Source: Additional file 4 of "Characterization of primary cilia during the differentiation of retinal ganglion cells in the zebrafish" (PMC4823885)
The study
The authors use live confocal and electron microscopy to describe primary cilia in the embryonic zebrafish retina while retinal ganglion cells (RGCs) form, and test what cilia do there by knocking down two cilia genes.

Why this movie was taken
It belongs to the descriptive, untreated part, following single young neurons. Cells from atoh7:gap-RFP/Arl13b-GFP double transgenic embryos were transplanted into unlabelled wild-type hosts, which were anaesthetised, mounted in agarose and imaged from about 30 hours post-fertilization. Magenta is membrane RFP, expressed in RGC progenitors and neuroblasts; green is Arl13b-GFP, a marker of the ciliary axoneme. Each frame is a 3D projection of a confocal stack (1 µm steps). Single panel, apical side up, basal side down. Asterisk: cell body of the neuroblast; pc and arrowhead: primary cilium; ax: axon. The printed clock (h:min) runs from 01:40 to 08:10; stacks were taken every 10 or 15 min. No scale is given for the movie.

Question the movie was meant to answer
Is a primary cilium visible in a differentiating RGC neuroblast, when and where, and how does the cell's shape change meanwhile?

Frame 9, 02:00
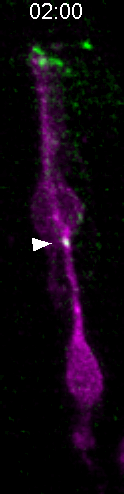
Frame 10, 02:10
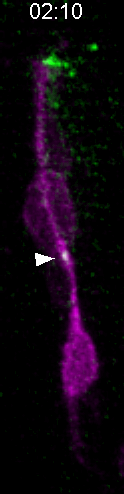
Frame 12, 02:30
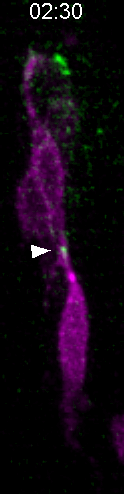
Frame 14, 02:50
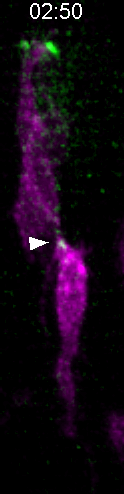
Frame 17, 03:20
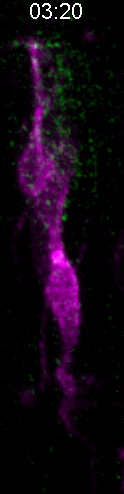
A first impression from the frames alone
After axon outgrowth, the soma moves apically up to a nearly stationary cilium, slides back, and swings apically again. Seen: from 02:20 to 03:00 the Arl13b-GFP spot barely moves while the neck fills and the soma moves up to it. From 03:10 to 04:00 the soma returns about halfway, and by 04:10-04:30 its bulk is apical again. The thin axon keeps its curve throughout. Known: other zebrafish work describes RGC soma position adjustments that mostly end when axons start to grow, and in many neurons the nucleus moves toward the centrosome. Inference: the ciliary base/centrosome may act as a stationary hub toward which the nucleus is drawn, giving a reversible movement after axonogenesis. Squeezing by neighbouring cells is the main alternative.

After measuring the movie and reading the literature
Young retinal neurons bob upward around axon sprouting
In 3 of 5 young zebrafish retinal neurons viewed, the cell body slid well away from the axon side and came partly or fully back; the axon was clearly out before the rise was seen in 2 of these, and nothing here shows that the cilium pulls it.

Untested first: no nuclear label, 3D data, labelled neighbours or motor block exists here, and the cilia-knockdown movies were not opened. Cause is therefore unknown.

What is seen is a neuroblast that already has an axon but whose cell body is not settled. It travels apically about 125 pixels between 01:40 and 03:00, roughly 17 um using the figure's bar, drops back about half of that by 04:00, and rises again by only about 35 pixels by 04:30. The thin axon keeps its curve, though its base drifts apically about 25 pixels during the rise, so the net rise is near 95-100. During the return, soma and base move in opposite senses, which rigid drift cannot give.

The Arl13b-GFP spot is real and almost stationary: from 02:10 to 03:10 it moves 2 pixels net while the soma moves 97. The reader was right that the soma comes up to it. But the spot is gone after 03:10, so 2 of the 3 movements cannot be related to it, and the second swing is weaker than described.

An out-and-back movement is seen in 3 of 5 cells viewed. In Additional file 2 a neuroblast with an axon lifts 114 pixels in 40 minutes beside a labelled neighbour that stays basal, then descends. In control-morpholino Additional file 6 a soma rises about 73 pixels net while its axon is emerging, then falls about four hours later. Additional file 5, with an axon, shows no clear out-and-back, which counts against generality; Additional file 3 has no axon marked for most of its length.

The same movies argue against a hub. In Additional file 2 the soma rises while the cilium is far above or not visible, stops well short, and later the cilium comes down. In Additional file 3 the soma stays nearly still while the cilium descends. An axoneme-free centrosome could still act unseen.

The paper shows the rise in Figs 5c and 3b without remark in the passages read, and its diagram keeps the soma basal. The nearest paper opened, a review, describes random fine positioning as apical attachment is lost, usually ending at axon growth. Against a simple match, these excursions are large, continue past axon growth, and in Additional file 2 begin while still apically attached. What is left as new is small: size and lateness in two cells. The original tracks could not be opened, so even that is uncertain.

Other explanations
1. Cilium or centrosome as a stationary hub pulling the nucleus. About 0.05. FOR: the spot holds still while the gap closes in 1 of 1 movement that can be scored here. AGAINST: in Additional file 2 the soma rises while the cilium is at the apical surface or invisible, stops far below it, and later the cilium is seen in the retracting process and comes to the soma. In Additional file 3 the soma stays nearly put and the cilium descends. So in 2 of 2 other cells with apical-process cilia the cilium is not a fixed goal. A centrosome without axoneme is invisible, so not fully excluded. The review calls centrosome pulling unlikely for the basal run.
2. Squeezing by neighbouring nuclei, as the mechanism inside the best explanation. About 0.45. FOR: crowded tissue; in Additional file 2 another labelled cell rounds up apically at 02:40. AGAINST: the one labelled upper neighbour does not move in step. Untested, since other neighbours are unlabelled.
3. Active microtubule or actomyosin movement without a ciliary hub, also inside the best explanation. About 0.35. No reporter; untested.
4. Drift, tilt or projection change. About 0.07. FOR: 3D projections; anchor shifts about 25-50 px; drift was measured by registration only in Additional file 6. AGAINST: parts of one cell move in opposite senses and the axon shape is kept.
5. Cell identity swap. About 0.02: soma, neck and axon are continuous in successive frames.

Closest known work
PMC5767219 (opened; nearest; review summarising Icha et al. 2016): fast basal somal translocation, then slower fine positioning with random movement around loss of apical attachment, usually ending at axon growth; centrosome and cilium trail apically. Same: cell type, species, non-directed soma movement. What is left as new: excursions of this size after axon outgrowth (2 cells), a return partway, and a cilium position for part of one. Icha et al. 2016 itself could not be opened, so its tracks were not checked and even this remainder may be known.
PMC1636330 (opened): apical processes pause, re-extend 5-10 um and oscillate 1-4 um during retraction; centrosome at the process tip in 20 of 20 cells. Process length, not soma.
PMC3087191 (opened): static apical centrosome in wild-type RGCs; soma movement toward laminin beads in culture.
PMC8356022 (abstract only): mouse photoreceptor nuclei make repeated dynein-dependent apical moves and slow, likely passive basal returns. Same logic, different cell and species.

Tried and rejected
Automatic cilium tracking after 03:10 gave scattered noise maxima and was not used. The upper-cell track switched between overlapping cells, so its correlation is weak. The anchor measure depends on a threshold and fading RFP. Automatic basal-end detection in Additional file 6 failed in several frames from frame 16, and its soma track jumps to the bright neck after about frame 38; neither stretch was used. Maxima in Additional file 2 merge with a neighbour in some frames, so its later return is partly read by eye. Additional files 3 and 5 were read by eye only, not tracked. PMC5084643 was a guessed id for Icha et al. and is not open; two topic searches did not find that paper. The knockdown movies were not compared: no calls were left, and they carry no cilium marker in the cells.

